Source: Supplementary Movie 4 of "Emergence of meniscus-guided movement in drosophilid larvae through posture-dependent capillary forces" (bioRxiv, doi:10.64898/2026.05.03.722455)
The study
The authors place larvae of several drosophilid species (Scaptodrosophila, Drosophila, Chymomyza) on water, film how they behave at the air-water interface, and analyse body posture and the physical forces acting there.

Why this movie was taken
It is part of the side-view description of larval behaviour at the water surface. The animal is a Scaptodrosophila dorsocentralis larva, untreated. In the matching methods, third-instar larvae are rinsed in distilled water, dried, and placed one at a time on water in a glass cube, then filmed from the side with a digital camera (Olympus TG-6) in macro mode. There is no fluorescent marker or dye: the larva appears pale against a dark background, and the horizontal pale band is the water surface seen edge-on. Single panel. The blurred pale area at the left edge is not identified for this movie. No clock, scale bar or label is visible in the first and last frames; frame rate and playback speed are not stated. About half of the 640 frames are duplicates.

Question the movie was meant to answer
What does the larva do with its body at the air-water interface, and does its position change over time?

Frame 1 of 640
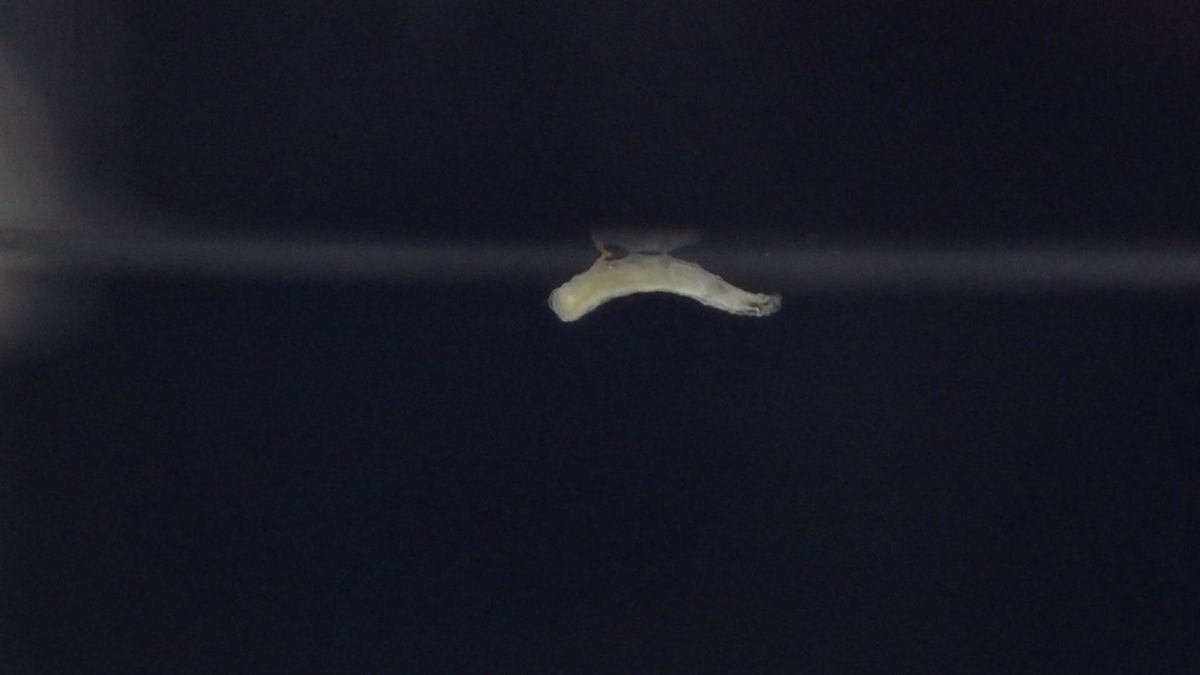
A single third-instar Scaptodrosophila dorsocentralis larva is hanging at the air-water interface. Its soft, segmented body is a fluid-filled tube: body-wall muscles squeeze and bend it against internal pressure, with motor circuits in the ventral nerve cord setting the pattern. In drosophilid larvae generally, air enters the tracheae mainly through posterior spiracles, so reaching the surface matters for breathing. Such larvae are usually slightly denser than water, and a poorly wetted patch of cuticle or spiracle can let surface tension carry the excess weight. Bending changes which parts touch the interface, so posture could alter both support and movement; the film tests whether it does, and whether the animal changes position.

Now the larva holds an arch, its mid-body against the water surface and both ends dipping below it. The pale patch just above its back suggests that the body is meeting or deforming the interface, though part of it may be a reflection. The tapered end with dark internal marks is probably the head with its mouthparts, and the blunter end the tail; a small orange-brown projection near that end reaches the surface and may be a spiracle. One frame cannot show whether muscles actively hold this arch or capillary forces impose it.

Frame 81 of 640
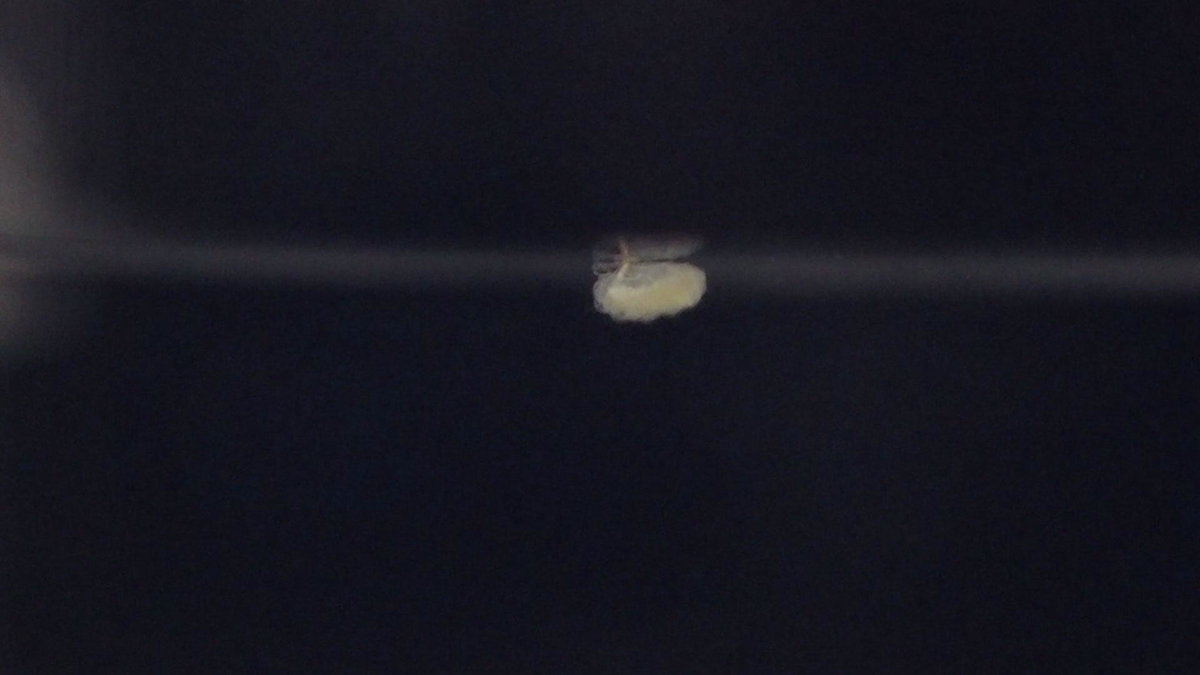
The larva is actively reshaping its body while its tail stays tethered to the surface, which makes the opening arch hard to explain by capillary forces alone. The orange-brown tip proves to be the end of a slender stalk arising from the tail. It is very probably the paired posterior spiracles on their respiratory process, and it stays at the interface as the tail sinks and the stalk lifts upright. The head end first curls progressively downward, away from the spiracle-bearing back, as expected if ventral body-wall muscles shorten, and the back separates from the surface. The whole animal then hangs by the stalk, so surface tension at the spiracles, probably water-repellent, now seems to carry the load.

Next comes the main event: the curl reverses. The head disappears briefly against the body's flank and reappears on the opposite, spiracle-bearing side, so the larva doubles back over its own tail as an open loop. The mouthparts come up beside the stalk, near the surface, and the loop closes as the body rises against the interface. The visible body is now about half its starting length, mainly through folding. The speed of the swing suggests that lateral and then dorsal muscles take over from ventral ones, with some roll around the stalk also possible. The head end now points the other way although the tail never let go.

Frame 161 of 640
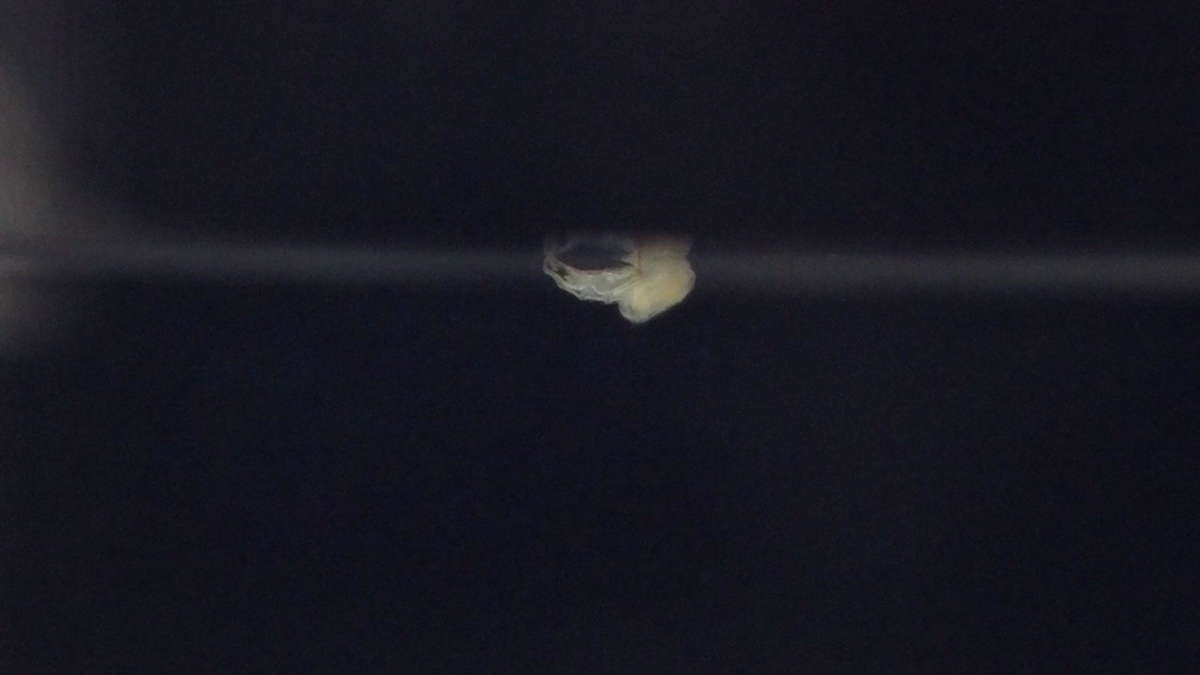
The larva now opens its tight fold by sliding the front of its body forward along the surface, and so comes to touch the interface near both ends. The head region was already at the surface when the body was compact; from there the front segments emerge quickly as a slender, translucent extension carrying the dark mouthparts, then lengthen more slowly as the posture settles. Partial relaxation of the fold, with body fluid squeezed forward by the plump rear, could extend them, and dorsal muscles probably hold the upward bend. Turning toward the side view may add to the apparent lengthening.

The spiracular stalk, which stood beside the head, drops out of view for a moment and reappears behind the front segments, upright at the surface against the plump rear. The tail has therefore shifted relative to the head, so head, mid-body and tail now bend in different directions. This would keep the airway open while adding a second contact that capillary forces could act on. The plump part barely shifts, so this is mainly reshaping, not travel.

The dark lens above the head is probably water between the concave body and its mirror image, so the pale patch is weaker evidence for surface contact than I suggested earlier.

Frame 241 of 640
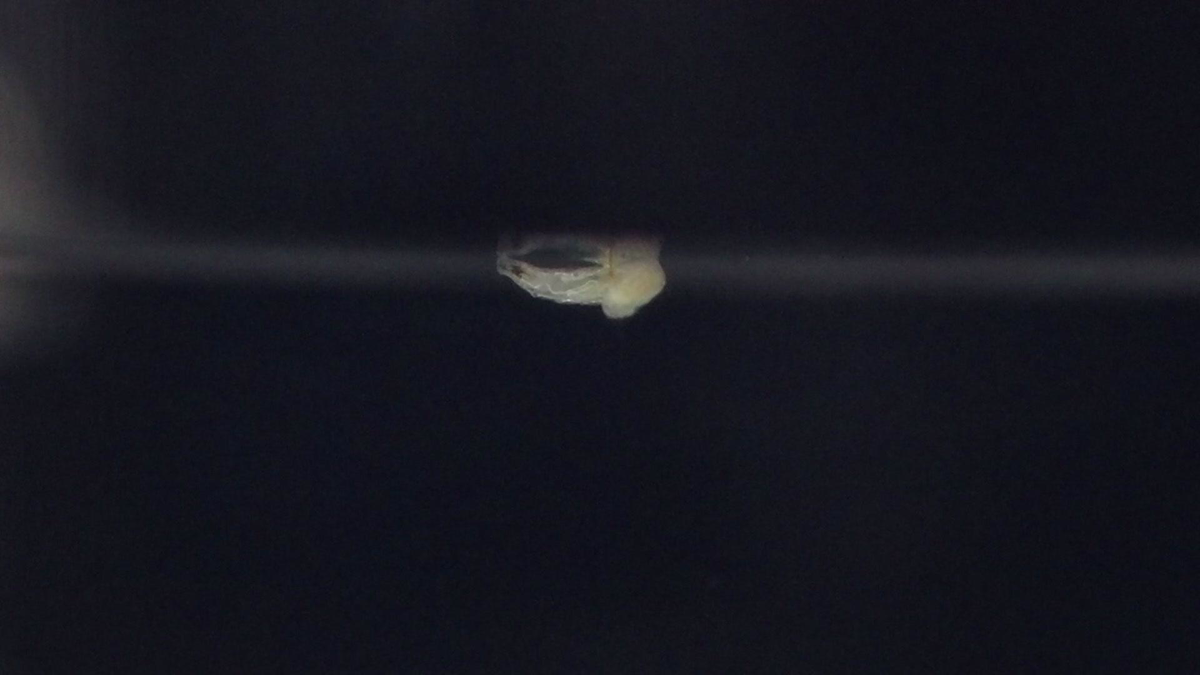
The larva is now travelling along the interface, head first, while holding its folded posture. The head, upright spiracular stalk and plump rear all shift the same way while the background stays put, so the whole animal moves, by roughly a fifth of its visible folded length. The head gains slightly more than the rear, so the front segments also extend a little, or turn further into side view.

The glide is slow and fairly steady, with no obvious peristaltic wave or stroke, so crawling or paddling is unlikely to drive it, though small movements could be missed. The larva may be using sustained muscle tone to hold contacts near its head and spiracles, letting uneven capillary forces pull it. In leaf-beetle larvae, an arched posture allows ascent of a sloping meniscus without limb strokes; something similar is possible here, but a water or air current could also carry the larva. The spiracles remain at the surface, so breathing can probably continue during travel.

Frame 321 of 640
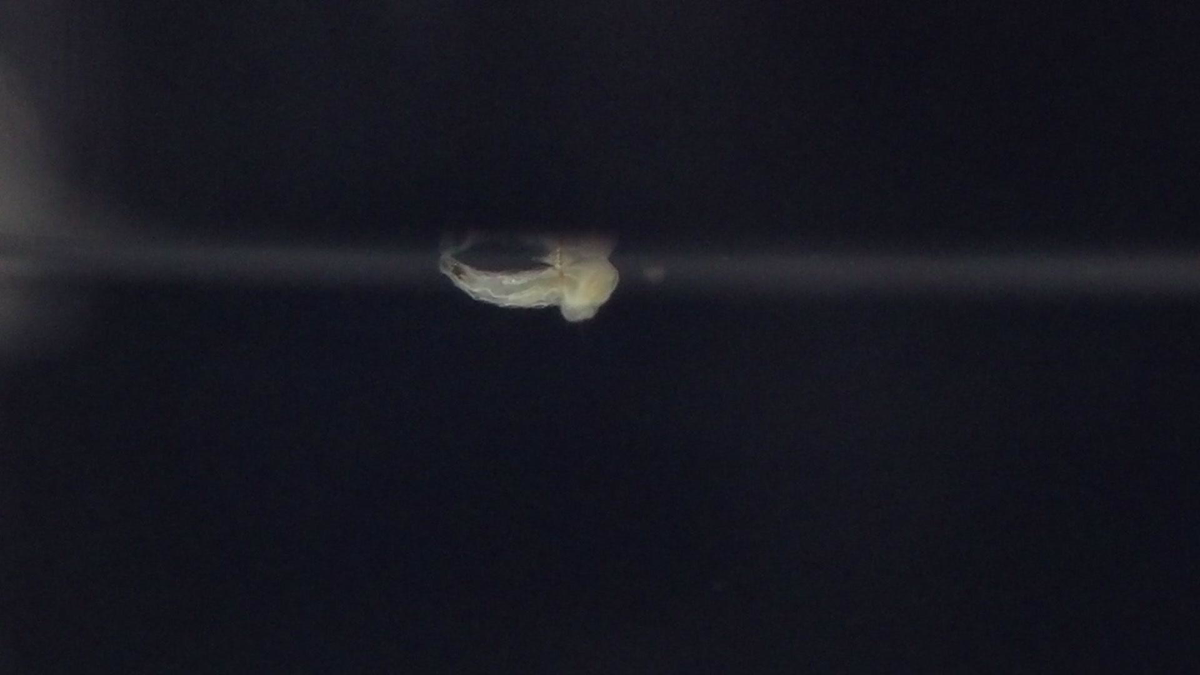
The larva keeps gliding head first along the interface, now about one and a half times as fast as in the last stretch, and the case for self-generated or capillary-driven travel gets stronger. A small speck level with the surface, first hidden by the larva, is uncovered behind its rear and then barely moves while the animal draws away. If the speck floats freely nearby, a general surface current is a poor explanation; it could instead be stuck to the glass or lie at another depth.

The whole folded body advances by about 0.3 of its visible length, against 0.2 before, and the rear speeds up steadily through the stretch. No stroke or peristaltic wave accompanies this, so a growing horizontal capillary pull is plausible, as when a floating body nears a sloping meniscus, but the surface slope is not resolved here. The head again gains on the rear, by a little under a tenth of body length, through mild extension or turning. The upright spiracular stalk and raised head hold their surface positions, probably through sustained muscle tone, so the airway can stay open throughout.

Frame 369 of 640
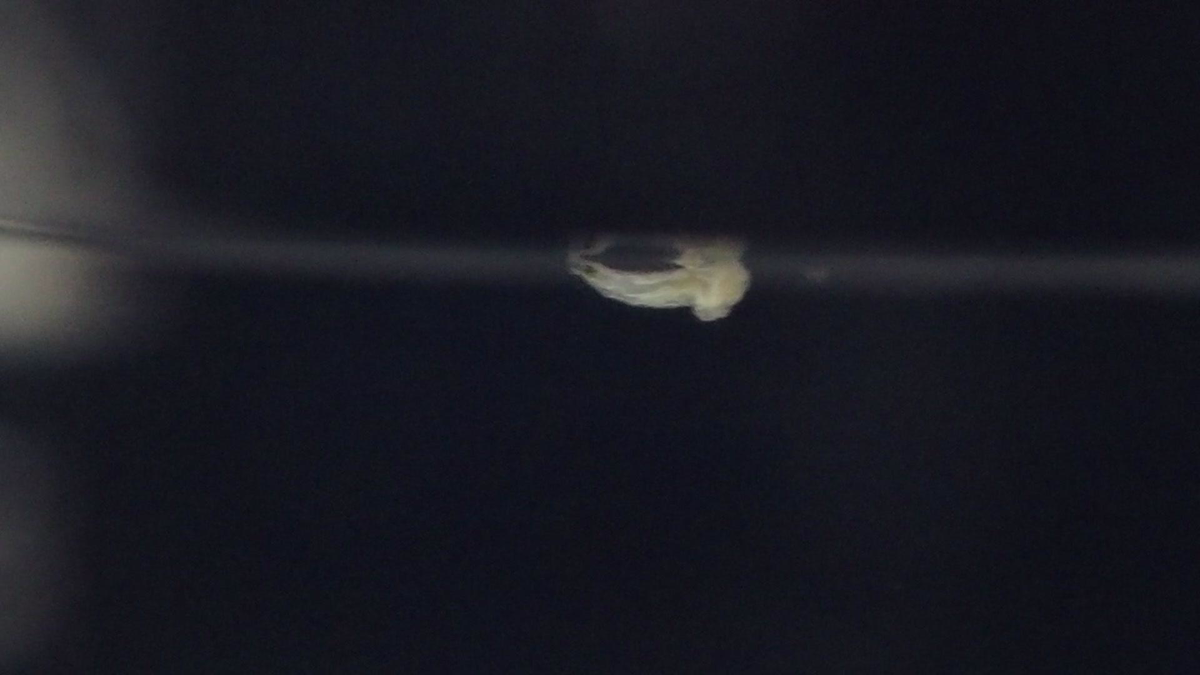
The larva keeps gliding head first, although it appears to slide backward because the camera is panning toward the side it faces. The pan carries the speck and the pale structure ahead the same way, so the speck is the better reference: the rear pulls away from it steadily, gaining nearly a fifth of the folded body length at about the earlier pace.

The new view shows where the larva is heading. The interface curves upward near the pale structure, probably a meniscus against a wall or object, giving the slope missing from my last note. A larva that deforms the surface upward at its contacts could be drawn up such a slope by capillary forces, but its contact shape is unresolved and it has not yet reached the steep part.

Its folded length barely changes and no stroke or peristaltic wave appears, consistent with muscles holding a posture while an outside force moves the body. The spiracular stalk stays upright at the surface, fading only in blurred frames.

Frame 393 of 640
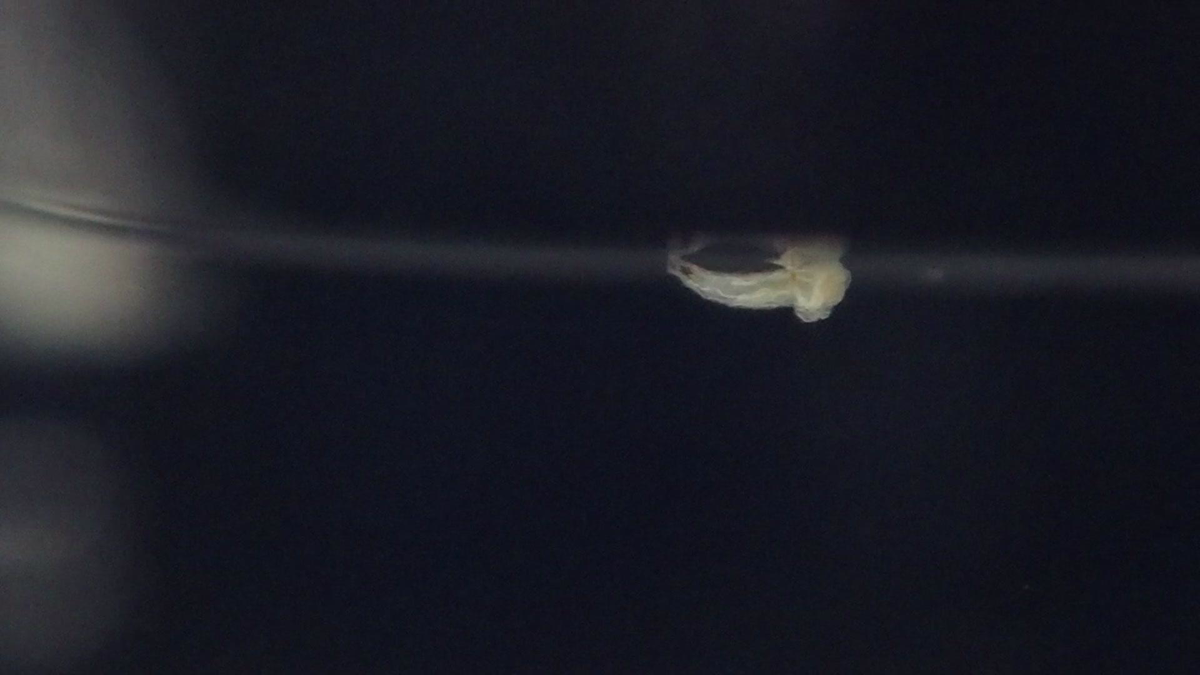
The larva keeps its folded posture and continues its slow glide. Measured against the speck behind it, the rear gains about another tenth of the folded body length, close to the earlier pace, while the camera pan again makes the animal seem to slide backward. The folded length, raised head and upright spiracular stalk hardly change, and no peristaltic wave or stroke appears. The posture is therefore sustained, probably by tonic muscle contraction against internal fluid pressure, with the airway kept at the surface.

More of the meniscus ahead is now in view, and its rise grades into a nearly level surface near the larva. A weak capillary pull there would fit a steady glide without sharp acceleration.

One caution on my last note: the gap to the blurred structure ahead does not shrink, and even widens slightly. Parallax during the pan could explain this if the structure lies at another depth, but drift of the speck is also possible, so approach to the meniscus is not yet secure.

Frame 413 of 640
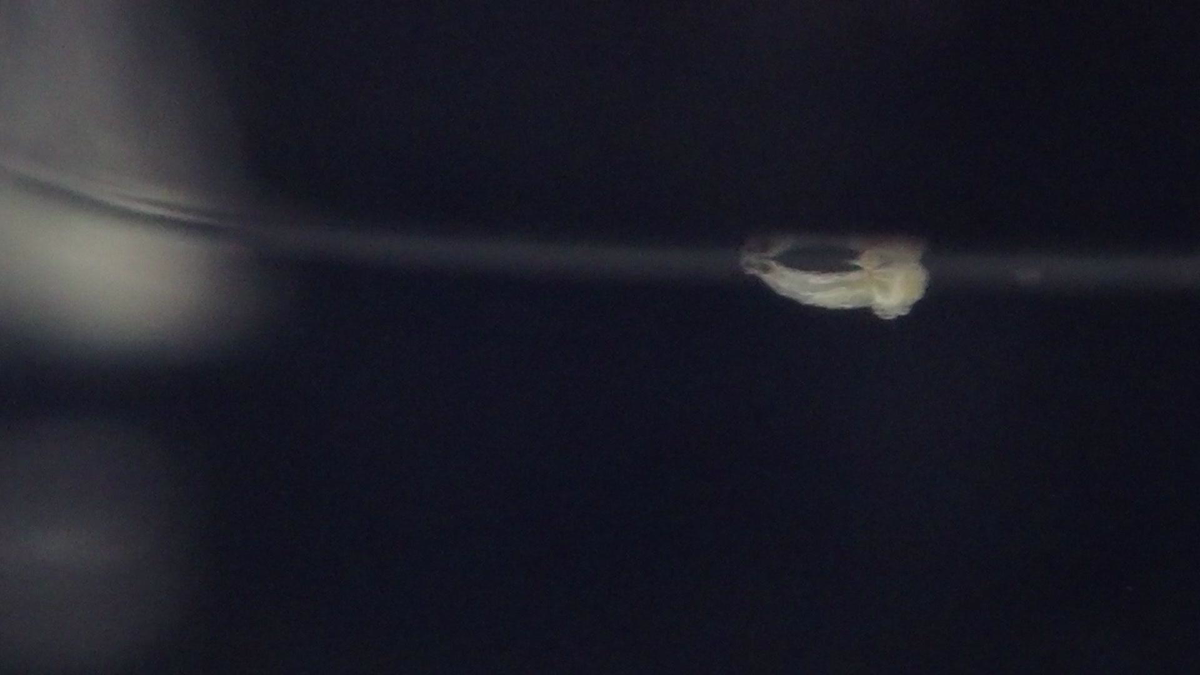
The larva's posture does not visibly change: the head region stays at the interface, the folded length stays nearly constant, and no peristaltic wave or stroke appears. The spiracular stalk is now only a faint line above an orange-brown mark at the surface, so its upright position is inferred more than seen. Steady muscle tone probably still holds the bend and keeps the airway at the surface.

The larva probably also keeps gliding. Its rear gains about a tenth of the folded body length on the speck behind it, at or slightly above the earlier pace, and the gap goes on growing in the moments when the camera nearly pauses, which depth parallax would not produce. The gap to the blurred structure ahead still widens by a similar amount, as expected if that structure lies at a different depth from the larva and speck. Drift of the speck itself cannot be excluded here, so the exact speed is uncertain. Capillary pull toward the rising meniscus remains plausible but untested in this stretch.

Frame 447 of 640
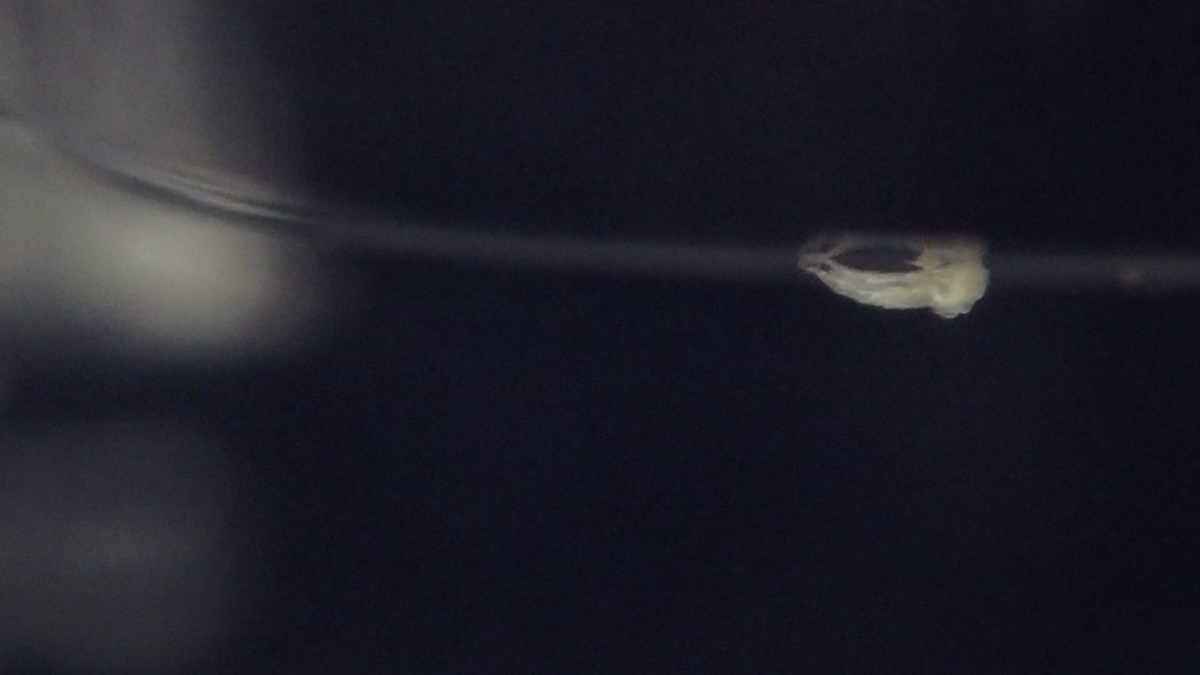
The larva is still advancing head first and is picking up speed. Its rear draws away from the speck by about a fifth of the folded body length, roughly a third faster per frame than in the last stretch, and the gap ahead to the blurred structure now narrows slightly instead of widening. The gap behind grows steadily even when the camera pan nearly pauses, which parallax alone would not readily produce. The two gaps change by different amounts, however, so the true speed stays uncertain and the speck itself may drift.

The larva does nothing visible to push itself: its folded length is unchanged, the head stays at the interface, and no wave or stroke appears. The stalk is hard to make out, but the orange-brown mark at its place remains level with the surface, so the spiracles are probably still there. Probably tonic muscle contraction keeps the body bent while an outside force moves it. Advance toward the rising meniscus fits capillary attraction, but a gentle current is not excluded. The steep part is still well ahead, so slow motion is expected if the capillary pull is weak here.

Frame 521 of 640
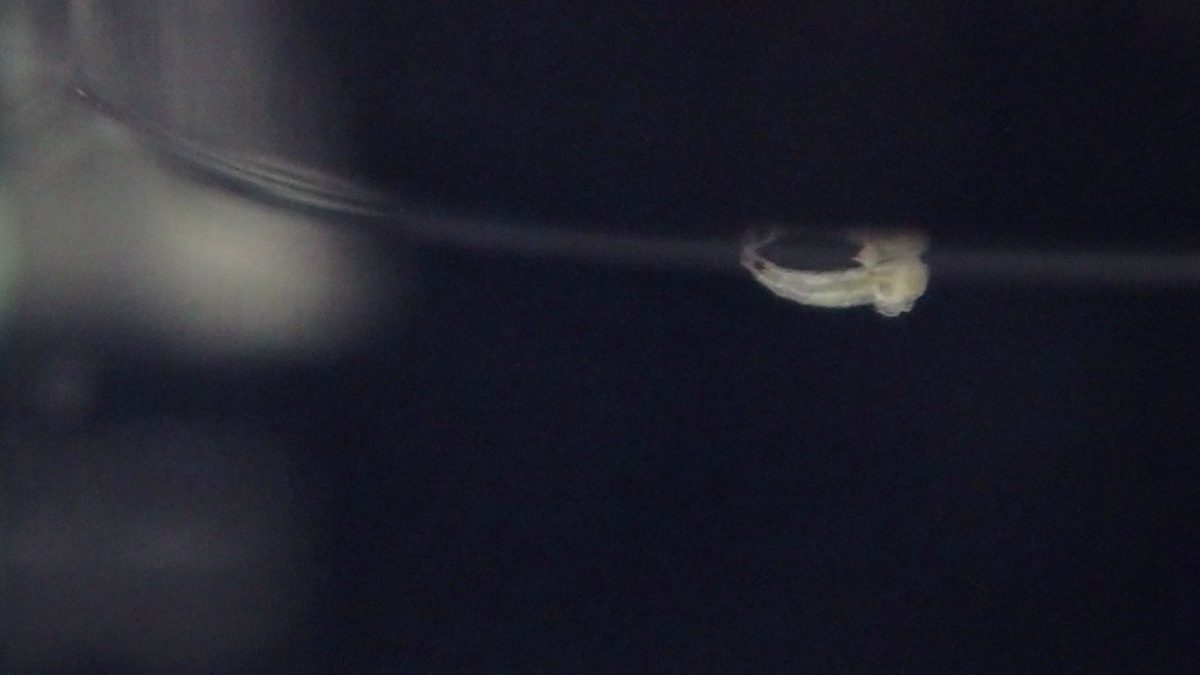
The larva is now clearly gliding head first toward the rising meniscus, and much faster than before. Once the camera settles, the structure ahead holds still while head and rear advance together by about half the folded body length. That pace is about five times the average of the earlier still-background stretch, taking playback as uniform, and it rises by nearly half again within these frames. This settles much of my doubt about whether the larva was approaching.

The larva adds no visible effort: folded length and bend are maintained, and no peristaltic wave or stroke accompanies the speed-up. The stalk itself is not resolved, but an orange-brown mark stays level with the surface where it stood, so the spiracles probably remain at the interface. Tonic muscle contraction probably holds the surface contacts in place while an outside force does the moving. Going faster as the slope gets closer is what capillary attraction predicts: for floating bodies near a wall the pull grows steeply as the gap shrinks, and it is attractive when body and wall both raise, or both depress, the surface [PMC8004620], while water drag opposes it. A current toward the wall is not excluded, since the speck has left view. The larva is still about two folded body lengths from the steep part.

